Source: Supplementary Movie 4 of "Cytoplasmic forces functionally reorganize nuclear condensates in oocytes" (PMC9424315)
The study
The authors use growing mouse oocytes, arrested in prophase I, to ask whether forces made by the cytoskeleton in the cytoplasm affect liquid-like condensates inside the nucleus.

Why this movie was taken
To follow nuclear speckle droplets over a short time under different cytoskeletal conditions. Oocytes were injected with RNA for SRSF2-GFP, a nuclear speckle marker that also has a dissolved pool filling the nucleoplasm; signal appears dark on a light background. Eight panels, one nucleus each. Top row: NSN (earlier growth stage, non-surrounded nucleolus). Bottom row: SN (fully grown, surrounded nucleolus). Columns, left to right: Control; Nocodazole (disrupts microtubules; used to amplify forces on the nucleus); Taxol (stabilises microtubules; used to obstruct them); FMN2-/- (lacks the F-actin nucleator Formin2; used to disrupt actin-based forces). Spinning-disk stream imaging, single z-plane, 0.5 s per frame, 100 frames; images smoothed for display. Clock in mm:ss, 00:00 to 00:49. Scale bar 5 µm.

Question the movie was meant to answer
How do the SRSF2-GFP droplets behave over about 50 s at each stage, and does this differ between the conditions?

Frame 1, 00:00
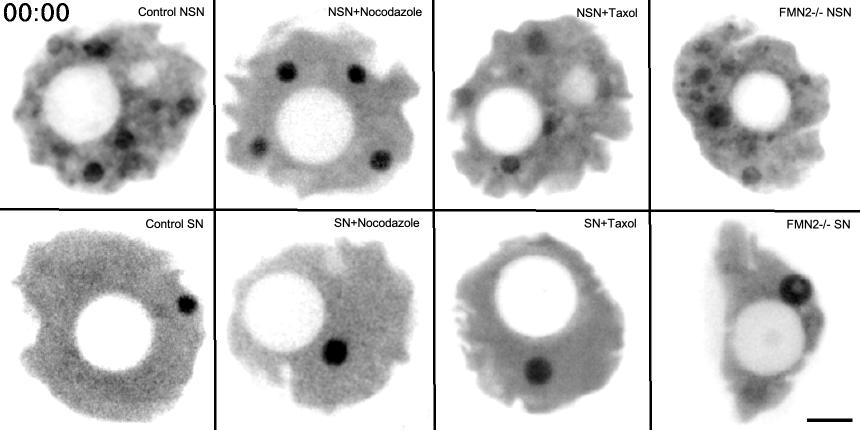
Each panel shows one oocyte nucleus, where SRSF2-GFP, a splicing factor, is shared between a dissolved nucleoplasmic pool and dense nuclear speckles, liquid-like condensates that store and supply RNA-processing factors. The large round pale body is the nucleolus, which excludes SRSF2. Outside the envelope, Formin2-nucleated actin filaments and the vesicles and motors of a growing oocyte stir the cytoplasm; in other work this agitation kicks and dents the nucleus. Microtubules probably temper that agitation, so nocodazole should strengthen the forces, Taxol obstruct them, and Formin2 loss remove the actin-based part. The test is whether such forces reach the droplets, driving their movement, deformation and fusion.

At the start, the control NSN nucleus holds many small droplets of uneven size, whereas the control SN nucleus shows one compact droplet near its edge, as expected if speckles coalesce during growth. The nocodazole NSN nucleus already has just four well-separated droplets in an even nucleoplasm, while the FMN2-/- NSN nucleus keeps many small ones crowded on one side of the nucleolus. The FMN2-/- SN nucleus is flattened along one side, and its main droplet encloses a pale, SRSF2-poor core. Most envelopes are folded, but a still cannot show active forcing, and one optical plane may miss other droplets.

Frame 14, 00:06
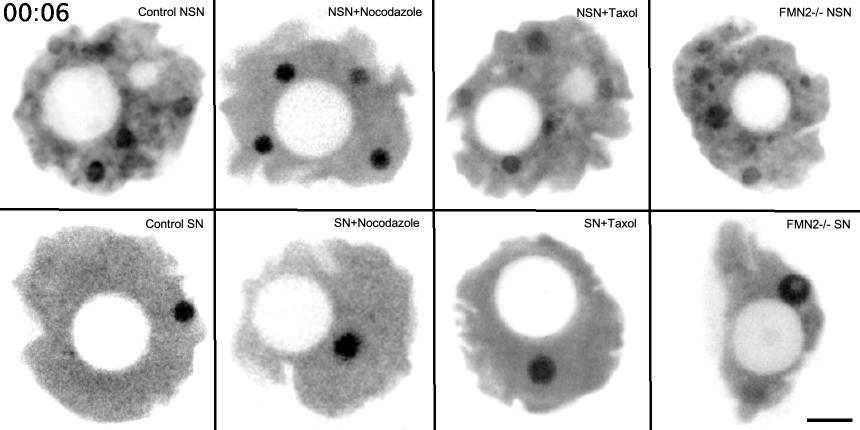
Within six seconds, the nuclei expected to feel the strongest cytoplasmic forces are already rearranging inside, which fits agitation crossing the envelope into the nucleoplasm. In the nocodazole SN nucleus, the droplet drifts steadily by roughly 1.5 µm. The nucleolus shifts less and in a somewhat different direction, so carriage of the whole nucleus cannot explain all of this; flow of the nucleoplasm probably contributes. The droplet's outline also turns ragged, but its signal dims by about a seventh at the same time, so a small shift through the focal plane explains this better than deformation. In the nocodazole NSN nucleus, the envelope reshapes and the nucleolus shifts; one droplet fades while another darkens, most likely because they move out of and into the focal plane rather than dissolve or grow.

The control SN droplet slides just under 1 µm along the envelope as a dent deepens on the opposite side. Control NSN droplets only jostle. Taxol and FMN2-/- nuclei barely change, so their folds are not being actively remodelled on this timescale, although the Taxol SN droplet creeps about 0.4 µm. No droplet clearly fuses yet.

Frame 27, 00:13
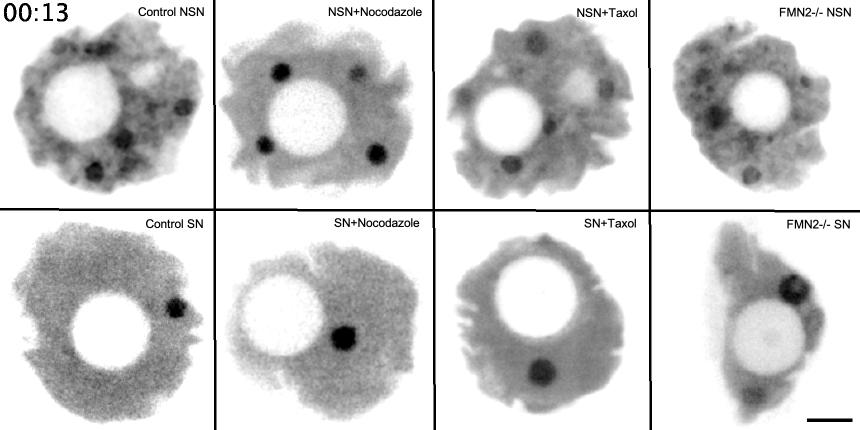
The droplets in the mobile nuclei keep moving relative to their surroundings, so the nuclear interior is being sheared and mixed, not carried as one block. In the control SN nucleus, the droplet holds near the envelope until about 00:10, then moves almost 1 µm inward while the nucleolus stays put. The neighbouring envelope becomes notched and the opposite dent shallows; a local envelope push could drive this step, though one plane cannot prove it.

In the nocodazole SN nucleus, the nucleolus and droplet each shift about 1 µm in different directions as envelope clefts remodel. The droplet's ragged outline becomes compact and nearly round within a few seconds as its signal recovers, so return to the focal plane is the simplest reading and no rounding by surface tension can be claimed. In the nocodazole NSN nucleus, the nucleolus closes on one droplet while others shift in different directions.

Control NSN droplets still only jostle, and Taxol and FMN2-/- nuclei remain nearly static. No fusion is visible.

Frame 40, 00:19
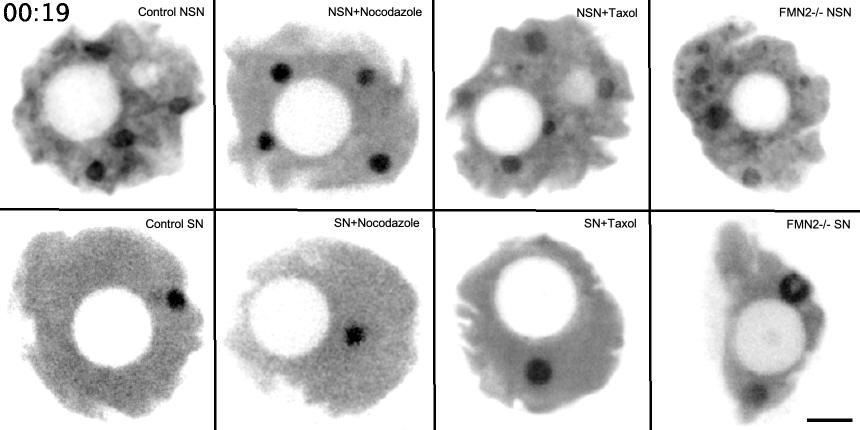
Nucleoplasmic motion in the nocodazole SN nucleus now probably carries the droplet through the optical section as well as across it. SRSF2-GFP signal breaks into specks, nearly vanishes at 00:17–00:18 and partly returns at 00:19, while the droplet and nucleolus shift about 1 µm in a shared direction and the envelope cleft shallows. Dissolving and re-forming so fast at one site is unlikely. The outline is ragged here only while the signal fades, as expected of a droplet seen near its edge or out of focus.

In the nocodazole NSN nucleus, one droplet travels about 1 µm while the one across the nucleolus barely moves, again indicating internal shear. The control SN droplet slides just under 1 µm along the envelope, mostly by 00:15, as the adjacent notch relaxes; its nucleolus follows about half as far.

The control NSN rim droplet flattens as the envelope beside it is drawn into a point, suggesting local deformation. Neighbouring droplets crowd together, but fusion is unresolved. Taxol and FMN2-/- droplets barely shift.

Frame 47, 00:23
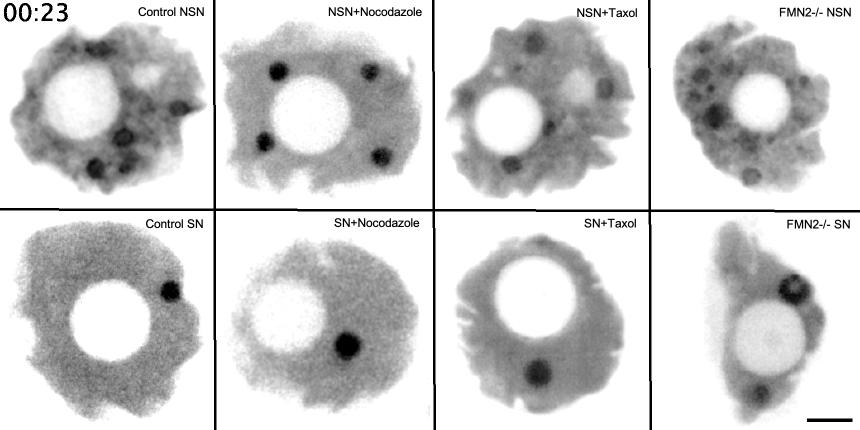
The nocodazole SN nucleus brings its droplet back into the optical section, which supports passage through the plane over dissolution. The specks fill in to a dense, nearly round body by 00:21, about where they had faded, and the droplet then moves about 1.3 µm, mostly around the nucleolus. Meanwhile the nucleolus hardly moves sideways but looks slightly smaller and softer-edged, and a cleft opens in the envelope. The interior is probably rolling or tilting, carrying the two bodies through the plane differently.

The control SN droplet moves about 1 µm, but here the nucleolus follows most of the way in the same direction as the envelope reshapes, so much of this step is shared transport. In the nocodazole NSN nucleus, an envelope spike retracts and the two droplets on that side shift just under 1 µm, while the opposite pair hardly moves, suggesting local forcing.

In the control NSN nucleus, a droplet appears beside another, probably from out of focus, without fusing. Taxol and FMN2-/- droplets remain almost still.

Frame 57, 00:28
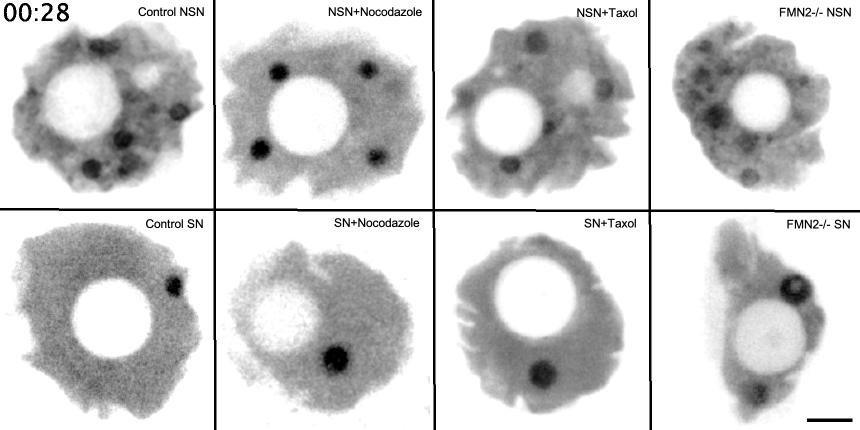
Nucleoplasmic flow keeps carrying the nocodazole SN droplet past the nucleolus: it travels about 2 µm at a steady pace while the nucleolus shifts only about 0.6 µm and becomes softer-edged. A lobe rises beside the envelope cleft at the same time, so internal flow and surface remodelling remain coupled, probably with some tilting. The droplet turns ragged again at 00:26–00:27 as its dense area shrinks by about a fifth, then both recover by 00:28. It stays nearly round meanwhile, so brief passage through focus is more likely than deformation.

In the control NSN nucleus, the rim droplet that was stretched toward the envelope point becomes rounder as that point retracts, as expected of a liquid released from local strain. The control SN droplet moves slightly inward, then back against the envelope, where it looks narrowed but also paler, so defocus may contribute. One nocodazole NSN droplet moves about 1 µm while another dims, probably leaving focus. A faint, diffuse SRSF2 patch also becomes visible beside that nucleus's envelope, possibly another droplet outside the plane.

The Taxol SN droplet creeps about 0.5 µm, so obstruction is incomplete; FMN2-/- droplets hardly move. No fusion is visible.

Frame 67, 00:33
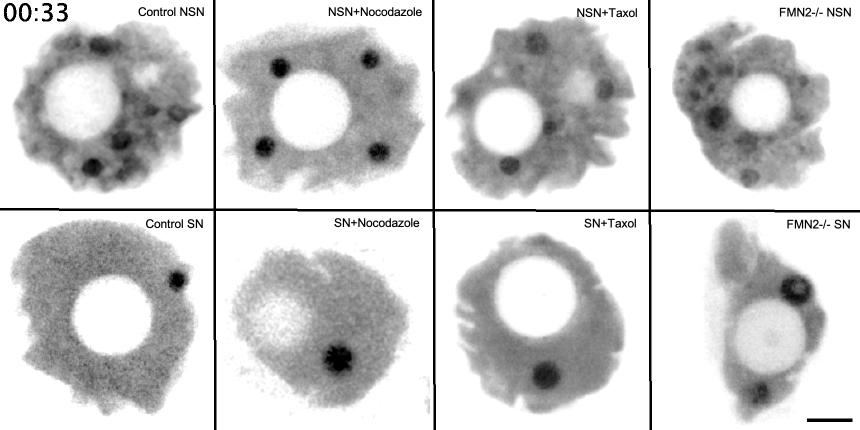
The forcing on the nocodazole NSN nucleus is now mostly shared transport: the nucleolus and three droplets shift about 0.5–0.7 µm in roughly the same direction. The fourth, beside the reshaping envelope, travels about 1 µm, so some local flow is added to whole-nucleus motion. The droplet that had dimmed darkens again, supporting passage through focus.

In the nocodazole SN nucleus, the droplet's run nearly stops while the nucleolus shifts about 0.6 µm, shrinks in section and blurs, and the lobe beside the cleft broadens and flattens. The nucleus probably keeps tilting, so motion across the plane pauses but motion through it continues. The droplet's core pales as its edge roughens, which fits the same loss of focus.

The control SN droplet moves about 0.7 µm along the envelope as the bulge below it recedes, while the nucleolus and the whole nuclear outline shift 0.3–0.4 µm the same way, so about half of this step is shared transport. It regains a round outline only partly. In the control NSN nucleus, the rim droplet pales as the envelope point re-extends, so any flattening is hard to separate from defocus.

The Taxol SN droplet creeps slightly; FMN2-/- droplets stay put. No fusion is visible.

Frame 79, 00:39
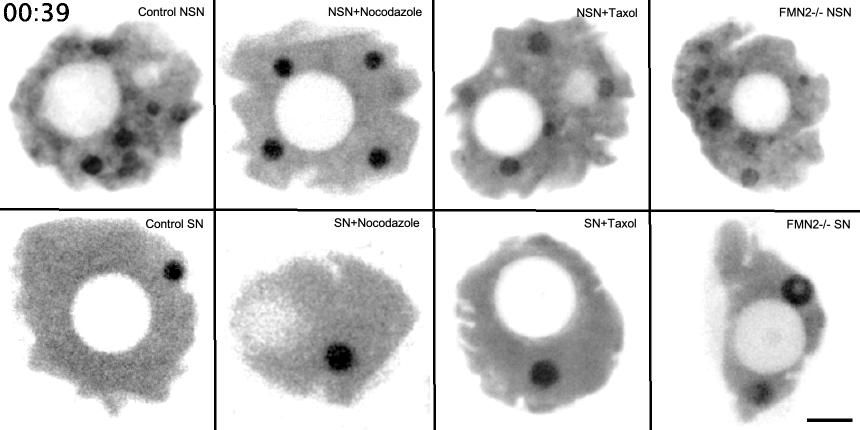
The forcing on the nocodazole SN nucleus now reshapes the whole envelope while the droplet stays almost in place, so surface remodelling does not always displace a droplet. The lobe on the nucleolus side of the cleft collapses, the cleft shifts about 1.5 µm, and the opposite end is drawn out by about 1 µm. The nucleolus moves about 1 µm away from that end and blurs further, which supports continued tilting. The droplet looks stretched at 00:34 and is rounder soon after, perhaps a brief deformation, but defocus could also contribute.

In the nocodazole NSN nucleus, two droplets follow the nucleolus by about 0.4 µm, but one beside an inward-moving envelope travels about 1 µm and another moves in a different direction, so local flow again adds to shared transport.

The control SN droplet moves about 1 µm along the envelope, spread over the interval and fastest near 00:37. The nuclear outline shifts about 0.5 µm the same way and its folds turn by roughly 3° in the same sense, so translation and slight rotation of the nucleus carry much of this step. Control NSN droplets jostle by less than 0.5 µm; the rim droplet flattens toward the envelope point while pale. Taxol and FMN2-/- droplets hardly move, and no fusion is visible.

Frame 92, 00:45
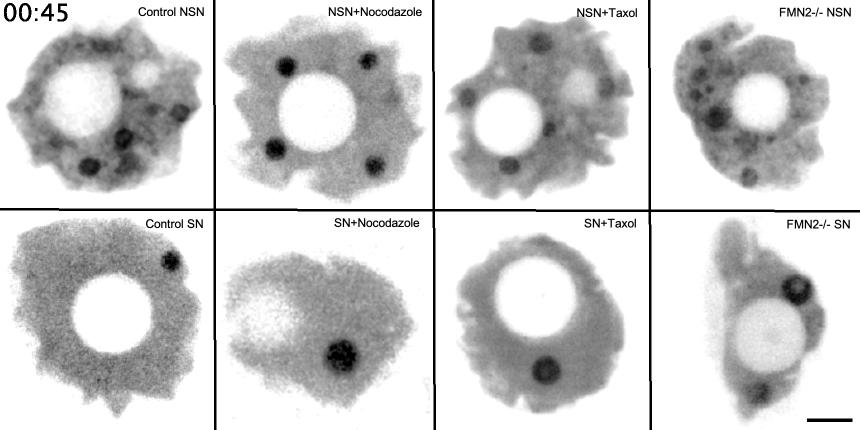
The forcing on the control SN nucleus again moves its droplet intermittently: it rests until about 00:42, then slides roughly 1.2 µm along the envelope while the nucleolus stays put. The envelope folds turn by about 3° in the same sense, which would carry a droplet at the rim by only about 0.5 µm. Slight nuclear rotation and a further local push or diffusion probably both contribute.

The nocodazole NSN nucleus shears internally. Two droplets follow the nucleolus by about 0.3 µm, a third moves about 0.6 µm against it, and the fourth travels about 1 µm toward the envelope. Meanwhile the cleft on their side fills outward, so nucleoplasm is probably drawn that way. The diffuse SRSF2 patch near that envelope begins to sharpen at 00:45.

In the nocodazole SN nucleus, the cleft deepens, then nearly closes, yet the droplet shifts only about 0.3 µm. Its core pales and its edge stays rough, consistent with continued loss of focus.

In the control NSN nucleus, some droplets pale as a small SRSF2-poor body sharpens, while the rim droplet darkens and rounds, fitting slight tilting over dissolution. The Taxol SN droplet creeps about 0.5 µm and shows a pale, SRSF2-poor centre from about 00:44, either internal separation or a new level of section. Taxol NSN and FMN2-/- droplets hardly move. No fusion is visible.

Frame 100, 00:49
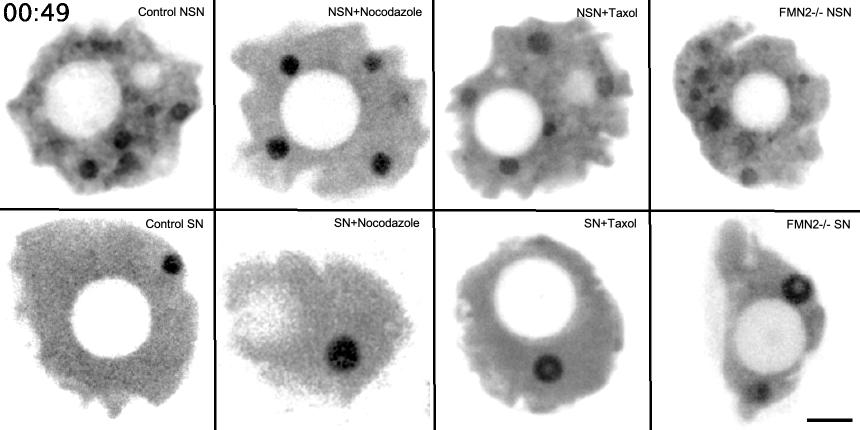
The forcing on the nocodazole NSN nucleus still mixes shared transport with local flow. Its nucleolus and three droplets shift about 0.3–0.6 µm in broadly the same direction, while the fourth travels about 0.8 µm toward the envelope as that side fills outward. One of the three dims. The SRSF2 patch near the envelope, faint and diffuse since about 00:28, now sharpens into a fifth body, probably a droplet nearing focus rather than nucleating; the four counted at the start were therefore probably not the full set.

The control SN droplet and nucleolus move together by about 0.5 µm as envelope notches smooth, so this step is mostly shared transport. In the nocodazole SN nucleus, the cleft reopens and the drawn-out end retracts slightly, yet the droplet barely shifts.

Control NSN, Taxol and FMN2-/- droplets move little, while the pale centre of the Taxol SN droplet becomes clearer. Over 49 s, the most mobile droplets lie in nuclei with agitated envelopes, nocodazole and control SN, consistent with cytoplasmic forces reaching the condensates. The Taxol SN droplet is an exception: it crept about 1.1 µm beneath an almost still envelope, so diffusion or other internal motion also moves droplets. No fusion was resolved, and one nucleus per condition cannot establish the difference.

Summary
In growing oocytes, SRSF2-GFP exchanges between dissolved nucleoplasm and speckle droplets. Actin-driven cytoplasmic agitation probably jostles the envelope, stirring the nucleoplasm and displacing droplets, with microtubules tempering it. In the nocodazole SN nucleus, the droplet drifted about 1.5 µm by 00:06, nearly vanished at 00:17–00:18, refilled by 00:21 and ran about 2 µm past the nucleolus by 00:28. It then slowed while the envelope kept remodelling and the nucleolus lost focus, suggesting tilt. The control SN droplet moved in bouts along the envelope, ending about 4.7 µm from its start; its nucleolus and nuclear outline shifted about 1.6 µm the same way, and from 00:28 the envelope folds turned by several degrees in the droplet's direction. Nocodazole NSN droplets moved in different directions at 00:13, 00:39 and 00:45, showing internal shear, but shared much of their transport at 00:33 and 00:49. Control NSN droplets jostled; one flattened and rounded as a nearby envelope point extended and retracted (00:19–00:28). Taxol and FMN2-/- droplets stayed nearly still, except for about 1.1 µm of slow Taxol SN creep. No fusion was resolved.

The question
Partly answered. Droplets jostle in control NSN and travel micrometres in control SN (compare 00:00, 00:13, 00:28, 00:49). Nocodazole gives larger motion than control in NSN; in SN it gives fast runs and passage through the focal plane, but the control SN droplet travels further net. Most Taxol and FMN2-/- droplets barely leave their starting positions, and their envelopes move under 0.1 µm per 6 s, against about 0.2–0.3 µm in controls and 0.4 µm or more with nocodazole. This fits cytoplasmic forces reaching the condensates. It does not prove it: each condition has one nucleus in one plane, nuclei differ in droplet number and size, and translation and rotation of the whole nucleus carry part of the motion. The Taxol SN droplet moved under a still envelope, so diffusion contributes too. Deformation is suggested only for the control NSN rim droplet; ragged outlines in nocodazole SN accompany fading and are probably defocus. In another movie of this study, two SN droplets merged within about 7 s of being seen together, so such an event could have been caught here, but its absence in 50 s says little about fusion rates.

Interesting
First, the FMN2-/- SN droplet has an SRSF2-poor core throughout, and the Taxol SN droplet shows one from about 00:44. Quiet nuclei may permit internal demixing, or the plane may have reached an existing core. The rings are clear; the cause is uncertain. Z-stacks with RNA and a second speckle protein, before and after restoring agitation, would test this.

Second, the control SN droplet advances along the envelope mostly one way after 00:10. Whole-nucleus translation and slight rotation account for part of the path; it may also be confined or weakly tethered at the rim. About 3 µm of the displacement remains relative to the nucleolus. Confidence is good for the path, moderate for the rotation, which envelope remodelling could mimic, and low for tethering. Three-dimensional tracking with labelled chromatin and lamina would separate these.

Third, SRSF2 bodies can emerge gradually. The FMN2-/- SN nucleus has a second one at its narrow end, diffuse at 00:00 and distinct by 00:28, and the nocodazole NSN nucleus has a patch beside the envelope that is diffuse at 00:28 and sharper by 00:46. They could be condensing slowly, or more likely drifting into focus. If the first is a droplet, unmerged droplets may persist without actin stirring. Volumetric imaging, photobleaching and Formin2 re-expression would test this.

